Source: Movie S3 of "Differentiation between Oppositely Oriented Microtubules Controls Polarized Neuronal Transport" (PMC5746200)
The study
The authors ask how the microtubules of mammalian neurons are arranged in axons and dendrites, and how this relates to where motor proteins carry cargo. They use super-resolution methods, including one that localizes and tracks single motors on the microtubules of extracted cells.

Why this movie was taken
It is raw data for that motor-based method, from a dendrite of a cultured rat hippocampal neuron (16-17 days in vitro according to the matching figure). The cell was opened with detergent, its cytoplasm extracted and the remaining cytoskeleton fixed with paraformaldehyde and kept in paclitaxel. Purified Drosophila kinesin heavy chain fragment fused to GFP, a plus-end-directed motor, was then added with ATP. Bright spots are GFP-kinesin; the microtubules themselves are not labelled in this channel. Single panel, grayscale, imaged by TIRF or highly inclined illumination at 10 frames per second for 16 s; playback 4x sped up. Scale bar 1 µm. The frames do not mark which end faces the cell body.

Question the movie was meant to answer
How do the added kinesins behave on the dendritic microtubules, and what does any movement indicate about microtubule orientation?

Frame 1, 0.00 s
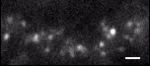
The microtubule bundle of this dendrite has been stripped of membrane, cytoplasm and soluble regulators, then fixed, so its tracks can no longer grow, shrink or slide. Each microtubule is polar, and kinesin-1 reads that polarity: its two heads step hand over hand along the lattice in 8-nm steps, one ATP per step, toward the plus end. In purified assays it covers roughly half a micrometre or more per second in runs of about a micrometre, so a walking GFP-kinesin should advance several tens of nanometres between frames, and its heading should report which way the microtubule beneath it points. Mammalian dendrites are known from other work to contain microtubules of both orientations; the test here is whether motors walk both ways, and along which paths.

At this instant a dozen or more motor spots are scattered along and across the roughly 10 µm of dendrite in view, consistent with many accessible microtubules rather than one track. Their brightness varies: the strongest spot probably holds several motors or a cluster, while dim, blurred patches may be motors deeper in the dendrite, moving, or unresolved. A single frame cannot separate walking motors from stalled or nonspecifically stuck ones, so polarity is still unread.

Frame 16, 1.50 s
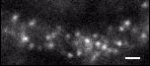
Kinesins are landing on and leaving the fixed microtubules so quickly that the set of bound motors is largely renewed within 1.5 s. The brightest spot has gone from its place, and motors now mark sites in the middle of the dendrite that had little signal. Because new spots keep appearing, bleaching alone cannot explain the turnover; it probably combines fresh binding from solution, detachment and walking. It also argues against most motors being permanently stuck, though one toward the right stays within about 0.2 µm from 0.8 to 1.5 s and may be stalled, or successive motors at nearly the same site.

Some motors already walk. On the lower left, one advances about 0.5 µm rightward from 0.8 to 1.4 s, near 0.8 µm/s, and at the lower edge of mid-dendrite another gains about 0.25 µm rightward from 1.2 to 1.5 s. Both speeds suit kinesin-1, so microtubules along the lower side probably have plus ends to the right. An upper mid-dendrite motor shifts about 0.3 µm the same way from 0.5 to 1.0 s, but its neighbours are too crowded to be sure it is one motor. Several larger apparent jumps would be too fast for walking and are more likely different motors. Binding across the dendrite's width supports many accessible tracks, and no clear leftward walker has yet been seen.

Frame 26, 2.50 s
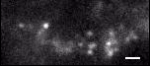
Kinesins now give the first hint of opposite headings. The motor near the lower edge of the dendrite keeps walking, gaining about 0.24 µm rightward between 1.5 and 1.8 s, and another at the right end gains about 0.35 µm, so both move at roughly 1 µm/s. A bright motor near the upper edge then drifts about 0.2 µm leftward from 2.2 to 2.5 s at similar speed. If each is a single walker, plus ends point both ways here, as expected for mixed-polarity tracks. The steps are short and neighbours crowded, so this is provisional.

Binding does not always mean progress. The brightest mid-dendrite signal stays within about 0.1 µm from 1.5 to 2.3 s, then is gone by 2.5 s. It is probably a stalled motor or several motors held at an obstacle, such as a retained microtubule-associated protein or a filament crossing, before release or bleaching.

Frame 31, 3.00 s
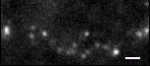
Kinesins keep giving two headings on these fixed microtubules, which strengthens the provisional mixed-polarity reading. On the upper left, the bright motor at 2.50 s steps about 0.08 µm farther left by 2.60 s and is lost by 2.70 s, probably through detachment or bleaching. Its left-hand neighbour moves about 0.14 µm left by 2.70 s. Near the lower edge, a dim motor advances about 0.2 µm rightward from 2.80 to 3.00 s, close to 1 µm/s. The cluster to its right shifts about 0.4 µm rightward after 2.60 s, but it changes shape and flares for one frame, so successive motors could mimic that movement.

These candidates put leftward walkers along the upper side and rightward ones lower down, hinting that like-oriented microtubules may group together; so few short tracks cannot establish it. The motor in the upper middle barely progresses until 2.70 s, then is confused with neighbours, so its heading stays unread.

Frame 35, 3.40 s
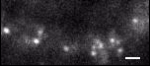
Kinesins now give the clearest evidence so far for opposite headings. On the upper left, one motor stays visible in all five frames and walks about 0.25 µm leftward, roughly 0.65 µm/s and in line with purified kinesin-1. About half a micrometre below it, a probable walker advances about 0.1 µm rightward from 3.20 to 3.40 s. Toward the right end, a lower-edge motor moves about 0.1 µm rightward by 3.20 s, then becomes uncertain; the motor above it steps about 0.15-0.2 µm leftward from 3.10 to 3.40 s, though its changing brightness suggests another motor may overlap it.

Opposed motors so close together imply neighbouring microtubules with plus ends pointing opposite ways. Leftward walkers again lie above rightward ones, strengthening the hint of like-oriented groups.

At the left end, the signal fades by 3.10 s and is back at nearly the same place by 3.30 s, more consistent with repeated binding at one accessible site than with a permanently stuck motor.

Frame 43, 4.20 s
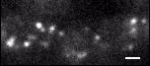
Kinesins now make several longer, steadier runs in both directions, so the mixed-polarity reading no longer rests on brief steps. Low on the left, one motor walks about 0.4 µm rightward from 3.70 to 4.20 s. Two lower mid-dendrite motors also head right, keeping about 0.75 µm apart from 3.70 to 3.90 s, as expected on one microtubule or on aligned neighbours. Above them, two motors go 0.3-0.4 µm leftward from 3.80 to 4.20 s. All move at about 0.8-0.9 µm/s, a normal kinesin-1 pace, so extraction and fixation have left these tracks walkable.

Repeated same-direction runs in each zone favour local groups of like-oriented microtubules. But the earlier leftward-above, rightward-below pattern is too simple: at the upper right edge, one motor moves about 0.15 µm rightward by 3.70 s and two others edge rightward from 4.10 to 4.20 s. Rightward tracks may therefore flank a leftward group there, though these runs are short.

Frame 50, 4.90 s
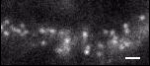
Kinesins keep walking both ways, with long clean tracks in each direction. A motor in the upper left-centre moves about 0.6 µm leftward from 4.20 to 4.90 s at a steady 0.85 µm/s, and from 4.70 s another walks the same way ahead of it, probably on the same or an aligned microtubule. At the lower edge mid-dendrite, one of the rightward motors seen earlier walks on until about 4.50 s, a run of roughly 0.8 µm in all, and another then advances about 0.25 µm rightward along almost the same path from 4.60 to 4.90 s. Successive motors heading one way on one path are what a single fixed microtubule, or aligned neighbours, would give. An upper-right motor moves a few tenths of a micrometre rightward before reaching the edge of view, supporting the proposed rightward flank.

The lower left complicates the zones: rightward movement ends by 4.40 s, then a motor seen at almost the same place walks about 0.3 µm leftward by 4.80 s. Kinesin-1 does not normally reverse, so a second motor probably bound an antiparallel neighbour too close to resolve. Groups of like-oriented microtubules may therefore be locally intermixed.

Many more motors are bound mid-dendrite and to its right after 4.40 s, perhaps chance binding from solution; several barely advance, so their headings remain unread.

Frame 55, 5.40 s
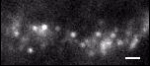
Kinesins keep leftward and rightward headings in separate parts of the dendrite. Along the upper left-centre, the bright motor walks about 0.2 µm leftward from 5.10 to 5.40 s, near 0.75 µm/s. A second follows about 0.9 µm behind from 5.20 s with nearly constant spacing, probably on the same or an aligned microtubule. Ahead of them, another motor shifts only about 0.1 µm rightward over 0.2 s; among overlapping neighbours that is too little to place an antiparallel track there.

Right of mid-dendrite, on the upper side, a motor advances about 0.4 µm rightward from 4.90 to 5.30 s, again supporting a rightward track there. At the lower side of mid-dendrite, another covers a similar distance the same way over the same time, brightening as it goes. Both move at about 0.9 µm/s, so the lower side and the upper right again read plus ends to the right while the upper left reads the opposite.

Most of the mid-dendrite crowd loses its sharp spots by 5.00 s, consistent with brief binding. On the lower left, motor signal flares but stays put from 5.00 to 5.20 s, then disappears: probably a stall, or successive binding at one site.

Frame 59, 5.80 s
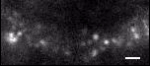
Kinesins now favour leftward runs in the middle and right-centre, while the upper-left motors stop giving a clear reading. Right of mid-dendrite, two bright motors move left nearly in parallel, about 0.7 µm apart: the upper one goes roughly 0.2 µm from 5.60 to 5.80 s, the lower one a similar distance from 5.50 s. Farther left, a dimming motor steps about 0.17 µm left by 5.60 s. These speeds fit kinesin-1 and suggest a locally like-oriented group.

On the upper left, the bright leftward motor advances about 0.1 µm by 5.50 s, then stays put and fades by 5.70 s, probably held before release or bleaching. The motor ahead makes no net progress; by 5.60 s its signal lies slightly left of where it began, so its heading stays unread.

On the lower left, a 0.9 µm jump in 0.1 s is far too fast for walking, so it indicates a different motor. At the left end, several motor spots sharpen by 5.80 s, consistent with fresh binding.

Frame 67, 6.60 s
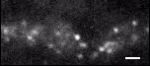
Many kinesins are now held while a few still walk, and the walkers read mostly leftward. At the left end, a bright motor moves about 0.27 µm leftward from 5.80 to 6.20 s, near 0.7 µm/s, so a microtubule there has its plus end to the left. Of the leftward pair seen at 5.80 s, the upper motor is gone by 5.90 s, but the lower goes about 0.15 µm farther left by 6.00 s before being lost by 6.10 s, extending its run. On the left, one motor edges about 0.2 µm rightward by 6.20 s, mostly in its first step, so it is a weak candidate walker.

Other motors stay where they are. Right of mid-dendrite, a lower-edge motor stays within about 0.1 µm from 5.80 to 6.30 s, when a free walker would cover about 0.4 µm. Above it, bright motor signal appears by 6.10 s and remains within about 0.2 µm to 6.60 s, stretching and flaring midway as if another motor joined it. Obstacles or partly inactive motors could explain both. Held motors still mark accessible sites, but without an orientation.

A bright mid-dendrite motor at 6.60 s was absent at 6.50 s, showing that fresh binding continues despite the stalls.

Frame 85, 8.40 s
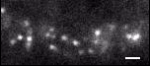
Kinesins exchange quickly over this longer interval yet keep walking both ways, with rightward runs commonest along the lower side. On the right, one motor moves about 0.35 µm rightward from 6.80 to 7.20 s. On the lower side of mid-dendrite, a bright motor gains a similar distance from 7.90 to 8.30 s, and at the lower edge another goes about 0.35 µm rightward from 6.60 to 7.10 s. Their speeds, 0.7-0.9 µm/s, fit kinesin-1, and their heading repeats that of earlier lower-edge walkers, so like-oriented microtubules probably group there.

An upper-right motor moves about 0.25 µm leftward from 7.20 to 7.50 s. If it is one walker, the upper-right flank is not purely rightward.

Continued landing more than 6 s into the record shows that active motor and open binding sites have not run out. The bright mid-dendrite motor seen at 6.60 s is gone by 6.90 s, and a bright patch about 0.7 µm long, probably several motors, appears near the right end between 8.10 and 8.40 s. Two motors at the left hold almost still from 8.10 to 8.40 s. One lies above the main bundle, so it may be on a stray microtubule or stuck nonspecifically.

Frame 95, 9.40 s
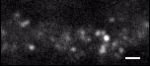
Kinesins are walking both ways again, in three long runs. In the patch near the right end, the bright motor barely moves until 8.60 s, then heads leftward, covering about 0.55 µm by 9.20 s at roughly 0.9 µm/s before it can no longer be followed. In mid-dendrite, another goes about 0.6 µm leftward from 8.40 to 9.20 s, dimming as it walks. About 0.7 µm below it, along the lower edge, a motor advances about 0.65 µm rightward over the same time. Farther right, another gains about 0.3 µm rightward from 8.90 s. The lower edge therefore probably carries microtubules with plus ends to the right, while leftward tracks run just above it.

Right of mid-dendrite, motor signal persists within about 0.2 µm throughout and is brightest from 8.80 to 9.20 s; a held motor or repeated landing at one accessible site would explain it. The left-end motor above the bundle is essentially gone by 8.90 s, through detachment or bleaching, so its apparent sticking remains unexplained.

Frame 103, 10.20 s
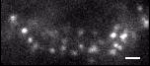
Two kinesins now part from almost the same place right of mid-dendrite, the most direct sign yet of closely packed opposite tracks. At 9.50-9.60 s their signals overlap; by 9.70 s they have separated, and from 9.60 to 10.00 s one walks about 0.35 µm leftward while the other, a little lower, goes a similar distance rightward as part of a run begun before 9.40 s. Both move at about 0.8-0.9 µm/s. Since kinesin-1 steps only toward plus ends, microtubules with opposite polarity must lie within about 0.2-0.3 µm of each other here.

Near the right end, another motor moves about 0.25 µm leftward from 9.90 to 10.20 s. Its speed fits kinesin-1, but its signal finishes elongated, so another motor may overlap it.

Binding and release continue alongside. The brightest motor at 9.40 s is much dimmer at the same place at 9.50 s and gone by 9.70 s, so it ended without walking away. A site just to its left is occupied at 9.40 s, essentially empty at 9.60 s, then occupied from 9.70 to 10.00 s with almost no movement. That favours repeated landing at an accessible site over one permanently stuck motor.

By 10.20 s, motors on the left form a curved row from the upper left to the lower edge. They may mark a bent microtubule path, but separate landings could produce the same row by chance.

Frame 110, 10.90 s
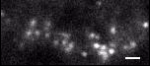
Kinesins again walk cleanly both ways, and the left half gives a matched pair. Along the lower edge, one motor advances about 0.4 µm rightward from 10.20 to 10.70 s. Roughly 1 µm above it, another goes about 0.5 µm leftward from 10.40 to 10.90 s. Both average about 0.8-1 µm/s and repeat the headings seen earlier in these zones, so local like-oriented groups gain support. Between the two paths, a motor stays within about 0.05 µm from 10.30 to 10.90 s, so the tracks carry walkers beside it while it is probably stalled.

Farther left, one member of the curved row heads almost straight left, fading along about 0.35 µm by 10.60 s, and its neighbour is gone by 10.30 s. The row was therefore probably chance alignment rather than a bent microtubule.

Right of mid-dendrite, a tight cluster of bright motors builds up by 10.80-10.90 s, mostly through fresh binding or motors coming into focus. Its members are too crowded and brief to show orientation.

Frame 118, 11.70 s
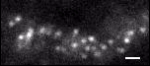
Kinesins keep walking both ways, and the lower edge again carries the cleanest rightward run. One motor there advances about 0.45 µm rightward from 11.20 to 11.70 s, steadily near 0.9 µm/s, repeating the heading seen earlier along this side. On the upper left-centre, a probable walker goes about 0.6 µm leftward from 11.00 to 11.70 s, although its signal blurs after 11.40 s and a second motor may overlap it. Farther left, a bright motor walks about 0.35 µm leftward from 11.10 to 11.60 s, near 0.7 µm/s, while another half a micrometre below it gains about 0.15 µm rightward, so opposite plus ends probably lie close together.

Held motors share this stretch. One near the upper edge at mid-dendrite stays within 0.1 µm from 11.30 to 11.70 s, and another farther right barely moves over the same period, so stalling is probably local to particular sites.

The crowded cluster right of mid-dendrite largely loses its bright motors by 11.30 s, and others bind nearby, consistent with brief binding rather than a lasting aggregate.

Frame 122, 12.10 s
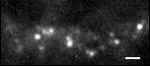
Kinesins in mid-dendrite keep walking leftward through a crowded interval, one above the other. The lower one covers about 0.33 µm from 11.70 to 12.10 s, near 0.8 µm/s, continuing a run that began at about 11.40 s and brightening at its end. The upper one is sharp from 11.90 s and shifts nearly 0.2 µm the same way by 12.10 s. Their shared heading suggests like-oriented tracks in this stretch, more firmly for the lower motor because it can be followed in every frame.

Elsewhere exchange is quick. Many motors keep a match from 11.70 to 11.80 s, but others appear or vanish within 0.1 s, and the bright left-hand motor at 12.10 s was absent 0.1 s earlier. This fits fresh binding and short stays.

Near the upper right end, one motor stays within about 0.1 µm from 11.80 to 12.00 s. The bright motor about 0.7 µm away at 12.10 s lies too far for one walking step and is probably different. Blurred patches at left-centre and right probably hold several unresolved motors, so they mark accessible microtubules without giving an orientation.

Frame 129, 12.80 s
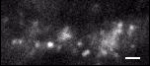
Kinesins again make readable runs in both directions, while bound motor piles up right of mid-dendrite. Near the upper right end, bright motor signal moves about 0.5 µm leftward from 12.10 to 12.80 s, near 0.75 µm/s. It stays elongated for much of the run, so two motors may overlap, but the run strengthens the weak leftward candidate at 8.40 s: that side is not a purely rightward flank. Indeed, along the upper edge of right-centre, a motor walks toward it, about 0.5 µm rightward over the same time, with a second heading the same way behind it from 12.20 s until it fades. Opposite plus ends therefore face each other across little more than a micrometre there.

On the left, a motor advances about 0.2 µm rightward from 12.30 to 12.60 s, until another nearby makes its identity uncertain. Lower down, a second gains about 0.15 µm rightward from 12.60 s, brightening as it goes. Both speeds fit kinesin-1. A motor at the lower edge holds from 12.30 to 12.60 s and is gone by 12.70 s.

Right of mid-dendrite, sharp motors at 12.60 s give way to a diffuse patch spanning much of the dendrite by 12.80 s. It probably combines many brief landings with motors deeper in the bundle, and gives no orientation.

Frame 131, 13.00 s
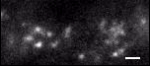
Kinesins are mostly held or exchanging here, so 0.2 s adds little about polarity. The diffuse patch right of mid-dendrite thins and breaks up by 13.00 s. The bright motor at its upper edge barely moves as it flares at 12.90 s, then is gone. This again fits brief landings, or motors near the edge of focus, rather than a lasting aggregate.

The one continuing walker is on the lower left. The motor already heading rightward at 12.80 s goes on by about 0.07 µm to 12.90 s; its signal then lies about 0.2 µm farther right at 13.00 s, but dimmer and changed in shape, so that last step may include a neighbour. About 0.85 µm behind it, another motor brightens but shifts only about 0.1 µm, so it is held or joined by another. Near the lower right, another motor stays within about 0.1 µm while brightening.

The motors gathering above the lower-left pair by 13.00 s are mostly fresh arrivals. Their apparent shifts are too large or too sideways to follow as walking, so they mark accessible sites but give no orientation yet.

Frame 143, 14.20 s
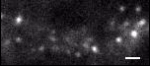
Kinesins now make some of the longest clean runs of the record, one each way. At the lower edge of mid-dendrite, a motor walks about 0.75 µm rightward from 13.30 to 14.20 s at roughly 0.85 µm/s, again placing plus ends to the right along this side. On the upper left, another covers about 0.7 µm leftward from 13.10 to 14.00 s at nearly the same speed before reaching the edge of view. Each stays distinct enough to follow through every frame, so chance replacement is unlikely, and both headings repeat those seen earlier in these zones.

Other motors agree locally. Just right of mid-dendrite, one moves about 0.27 µm leftward from 13.40 to 13.80 s, and a dimming motor below goes about 0.28 µm the same way by 14.00 s. In the right-centre, a bright motor walks about 0.3 µm leftward from 13.70 s. On the lower left, the motor held or joined by another at 13.00 s then shifts about 0.35 µm rightward by 13.40 s, so it was probably a walker that started late. On the upper right, elongated motor signal moves about 0.2 µm rightward from 13.90 to 14.20 s, weakly supporting a rightward track among leftward ones.

Above the bundle at the right, one motor stays put from 13.20 to 14.20 s and another is there from 13.70 s. They may be inactive on stray microtubules or stuck nonspecifically, so they carry no polarity information.

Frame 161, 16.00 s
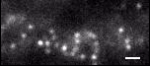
Kinesins go on walking both ways to the end of the record. On the upper right, the rightward motor gains about 0.25 µm more by 14.50 s, at roughly 0.8 µm/s, before reaching the edge of view. In the right-centre, another rightward walker covers about 0.55 µm from 15.10 to 15.70 s, near 0.9 µm/s. Below and to its left, a motor goes about 0.5 µm leftward from 15.40 to 16.00 s, and farther right one gains about 0.35 µm leftward from 15.00 to 15.40 s. Along the lower edge, left of centre, a motor heads rightward from 14.30 s. The upper right therefore keeps rightward tracks beside leftward ones below.

After the right-centre walker has moved on, a bright motor is present by 15.90 s near where it passed at 15.40 s, probably a new landing on an accessible microtubule. Above the bundle, one motor holds until about 15.40 s, then dims and blurs and is almost gone by 16.00 s, through release or bleaching.

Motor signal outlines a mid-dendrite ring about 1.5 µm across, partly formed at 15.90 s and clear at 16.00 s. No walker has been seen following that curve, so chance landings or a bright cluster out of focus explain it at least as well as a curled microtubule.

Across the record, walkers in both directions indicate mixed microtubule polarity, whichever end faces the cell body. Like-oriented groups are probable: rightward along the lower edge and upper right, leftward on the upper left and middle, with local mixing between them.

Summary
Added GFP-kinesin binds this dendrite's fixed microtubules, steps toward their plus ends using ATP, and lets go. Because the tracks cannot slide or grow, each motor's heading reports the polarity of the microtubule beneath it.

From 0 to 1.5 s, bound motors were largely exchanged while the first walkers moved rightward along the lower side; from 1.5 to 3.4 s short runs gave the first hints of opposite headings. Longer runs followed, most at about 0.6-0.9 µm/s: both ways at 3.7-4.9 s, 8.4-9.2 s and 10.2-10.9 s, with the longest clean ones at 13.1-14.4 s. These are normal kinesin-1 speeds, so extraction and fixation left the tracks walkable.

Walkers in both directions appear in every part of the record, among held and quickly replaced motors that give little reading. Fresh landings continued to 16 s, so active motor and accessible sites did not run out.

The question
Clearly for mixed polarity. Kinesins landed, walked up to about 0.9 µm, stalled or detached. They walked both ways along the dendrite, so its microtubules have mixed polarity. The best evidence is opposed runs at 8.40-9.20 s, two motors parting from nearly one place at 9.60-10.00 s, a matched pair about 1 µm apart at 10.20-10.90 s, and rightward and leftward runs of 0.7-0.9 µm after 13.10 s.

Grouping of like-oriented microtubules is well supported locally. Rightward runs dominate the lower edge from mid-dendrite to the right and recur on the upper right; leftward runs dominate the upper left and upper middle. Nearby walkers more than a second apart shared a heading in about 70% of pairs, against about 50% expected by chance. Headings still mix, most clearly in the middle of the right half. This agrees with other work reporting oppositely oriented dendritic microtubules in separate bundles (PMC12718633). The movie cannot say which heading is toward the cell body, or what fraction of microtubules points each way, because walkers count accessible tracks and many spots overlap. Other work reports that kinesin-1 loses its preference for stable, modified microtubules after this preparation (PMC12718633), so motor selectivity is a lesser worry.

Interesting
1. Some motors stall while others walk nearby (10.30-10.90 s). Retained microtubule-associated proteins, filament crossings or inactive motors could cause this; kinesin-1 is also inferred to pause spontaneously in purified assays, but only for about 0.1 s on average (PMC6139881), shorter than these stalls. The stalls are fairly clear, the cause is not. Test: map stall sites against MAP2 staining and super-resolved microtubules, and see whether stronger extraction removes them.

2. Motors seem to reoccupy the same sites (3.10-3.30 s, and right of mid-dendrite at 9.40-10.00 s). Exposed lattice could favour landing there, or tubulin modifications if some preference survives, though crowding or focus changes could mimic it. Confidence is low to moderate. Test: compare landing maps from long recordings with randomized positions, then stain for acetylated and tyrosinated tubulin.

3. Motor signal outlined a ring about 1.5 µm across at 15.90-16.00 s. A curled microtubule, perhaps bent by extraction, could produce it, but no motor walked along that curve during the record, and chance landings or a bright cluster out of focus would look similar. Confidence is very low. Test: accumulate localizations over minutes, look for walking along the curve, then image tubulin in the same dendrite.

